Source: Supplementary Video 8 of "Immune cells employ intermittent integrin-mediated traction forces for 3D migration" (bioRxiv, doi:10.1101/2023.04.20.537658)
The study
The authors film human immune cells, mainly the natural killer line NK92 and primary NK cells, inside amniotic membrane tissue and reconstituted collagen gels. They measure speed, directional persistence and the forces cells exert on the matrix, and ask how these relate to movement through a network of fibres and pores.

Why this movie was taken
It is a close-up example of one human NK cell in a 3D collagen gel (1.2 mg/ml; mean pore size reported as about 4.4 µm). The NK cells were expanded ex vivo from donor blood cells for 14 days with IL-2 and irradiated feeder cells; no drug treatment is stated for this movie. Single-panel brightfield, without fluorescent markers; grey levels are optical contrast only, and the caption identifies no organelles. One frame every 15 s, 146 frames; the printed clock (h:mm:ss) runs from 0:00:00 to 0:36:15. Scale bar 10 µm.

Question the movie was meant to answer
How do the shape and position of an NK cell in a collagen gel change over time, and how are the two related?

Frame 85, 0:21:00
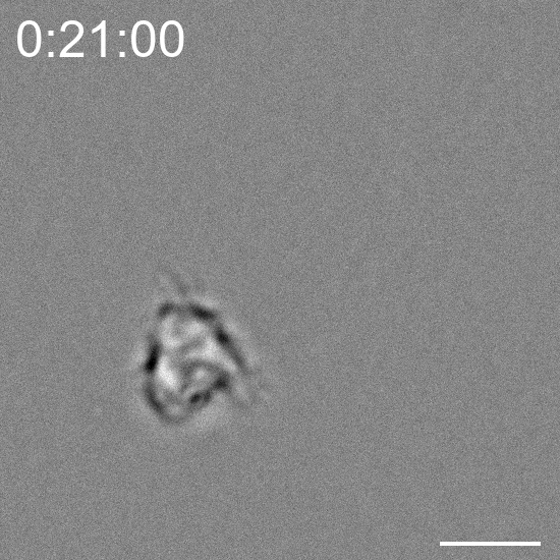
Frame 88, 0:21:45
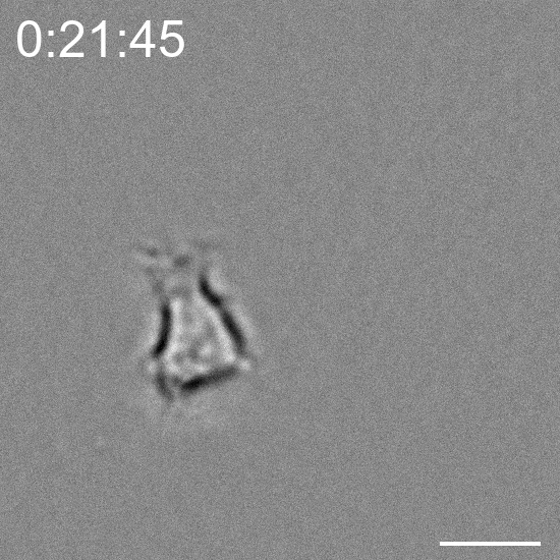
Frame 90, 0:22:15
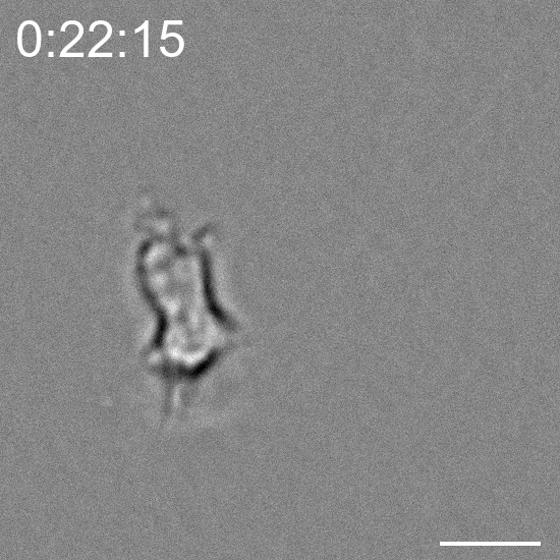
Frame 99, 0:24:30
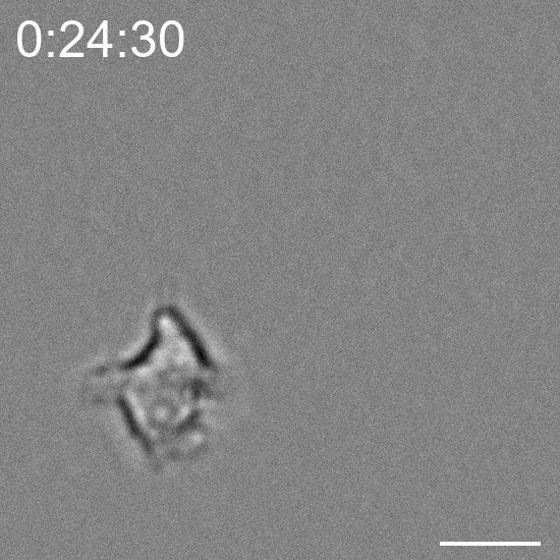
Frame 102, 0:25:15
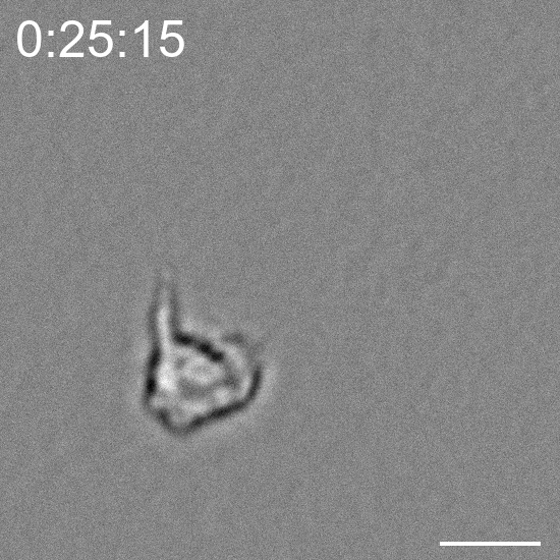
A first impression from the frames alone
A sharp edge repeatedly divides a pale lobe from the granular body, as if the old cortex stays behind when the membrane lifts off. Seen: at 0:20:30, 0:25:15, 0:30:30-0:31:00 and 0:36:15 a line crosses the cell where a smooth lobe joins the body. In frames 102 and 123 it roughly continues the body's outline, and the lobe beyond it lacks granules. The notes treat this only as a single case at 0:30:30. Established: in blebbing cells, membrane can detach and leave the former actin cortex as a scar that excludes organelles until it disassembles. Inference: some fronts may be blebs rather than actin-pushed lamellae, and loss of the scar could decide whether contents enter (a step) or the lobe is withdrawn (a failed probe). Alternatives are a lamella overlapping the body at another height, a fibre crossing the cell, or the edge of the nucleus.

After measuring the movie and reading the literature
Lines across the cell are not one thing
Dark lines cross this one immune cell where pale lobes join its body, but only 2 of 6 lobes behave as if an old cell skin had been left behind, and an ordinary thick-to-thin edge would look the same in those two.

A trapped NK cell keeps putting out pale lobes. The first reader saw an edge at their base and suggested that the old cortex stays behind when the membrane lifts off. The test this needs, actin and membrane together at about 1 s, cannot be run on this movie. What can be tested is place, timing and contrast, and these go against a single cause.

Contrast comes first, because it weakens the finding. Paths across the lobe base are many times the camera noise, but random patches of the body contain similar dark paths. Only 4 of 8 tested lines stand out (frames 82, 83, 123 and 125, 2-4% of the null, or 5-10% with a looser mask). Frames 62, 86, 102 and 119 do not (12-24%, or 21-35%). Lines hold their place when the flanks are redrawn.

I then compared 6 lobes. In 2 (frames 82, 86) the line lies 0.2-0.3 um from the previous outline and is weak or gone a frame later. A bleb predicts this; so does a thin lobe growing from a thick body. In 2 (62 and the rear lobe of 83) the edge becomes clear only after the lobe has extended. In 1 (the cap) the line starts 1.5-2 um inside the former outline, is weak in frames 120 and 122, and later moves with the retracting body. In 1 (frame 102) the line is ahead of the earlier outline. So 4 of 6 do not behave as cortex freshly left by the membrane. Two fan-like or ruffled lobes show the same body edge, so it is not special to blebs. Nor are all lobes clear: the cap is smoother than the body, the frame 82 lobe is textured.

In the migrating cell at the end, the main cross-line stays at y 166-172 for 75 s while the front moves at least 12.9 um. This fits the constriction named in the caption and marked by arrows in another cell (Fig. 4j). A second line, in the last frame, cannot be followed.

The NK92 cell of Video 7 has similar lines, one lasting 60 s.

The paper passages, Fig. 6 and the supplement do not mention blebs or internal edges. Actin scars are known in Dictyostelium. In mouse T cells in collagen, blebs appeared after Arp3 depletion, not in controls.

Thickness edges plus one gel-fixed neck are the best reading (about 65%), but the cause is inferred. True blebs in frames 82 or 86 remain possible (about 13%). One cell, no markers, lobes chosen by eye.

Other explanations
(a) Bleb with old cortex left behind: about 13% that at least one of f82 and f86 is such, about 2% that it explains all lines. FOR: position and brief life in 2 of 6 lobes. AGAINST: 4 of 6 have wrong timing or place; a thickness step at a new lobe's base also lies at the old outline; the f82 lobe is textured; f86 does not exceed the texture null (19-30%). The deciding test (actin plus membrane at about 1 s) cannot be run here.
(b) Gel-fixed neck or fibre ring: about 65% for the y~170 line (fixity seen, pore inferred). Possible elsewhere: f62 and f86 lines share y 308-312 and the f119-123 line stays at y 321-326. Against as a general cause: the f82 line is lost in f83 while the cell still covers the spot, and the cap line later moves. Fibres are not visible.
(c) Chance alignment of internal texture: cannot be excluded for f62, f86, f102 and f119 singly (12-24% of null, 21-35% with the looser mask); about 20% that this explains most of those four.
(d) Nuclear rim: about 10% overall, mainly for arcs such as Video 7 f112-115; no nuclear dye.
(e) Lamella overlapping at another height: a form of the best explanation, not separable without z.
(f) Camera noise or encoding: rejected, paths are several times the blank sd.

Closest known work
Nearest opened: PMC7028084 (passages), mouse cytotoxic T cells in collagen. Arp3-depleted cells make round blebs free of actin at the front, also followed in brightfield, expanding over 19 s; controls had lamellipodia and no blebs were observed. Same: lymphocyte, collagen, round front lobes. Differs: actin imaged, cells depleted. Left as new: only an untested suggestion for an untreated human NK cell.
PMC6375592 (passages): Dictyostelium; membrane detaches, the old cortex remains as an actin scar and fades over seconds. Same geometry as f82 and f86; differs in organism, actin marker and 0.8-1.7 s sampling.
PMC12994749 (passages): T-cell model combining blebs and adhesion; no scar observation in the passages read.
PMC11068741 and PMC12699424: abstracts only, blebs in monocytes; new cortex under a bleb while the old one is degraded.

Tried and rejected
Straight-axis profiles: texture gives minima as deep, so a path test was used. 
Position at the old outline as proof of a scar: a thickness step predicts the same. 
One fixed pore for all lines: the lines lie at different places and the cap line moves. 
'Edge lost, then contents enter': at 15 s both fall between the same two frames (f82-83, f86-87), so the order cannot be tested. 
First texture null: masks included the outline; replaced in a check. 
Not done: unbiased count of lobes with and without edges; lobes and flanks were chosen by eye.

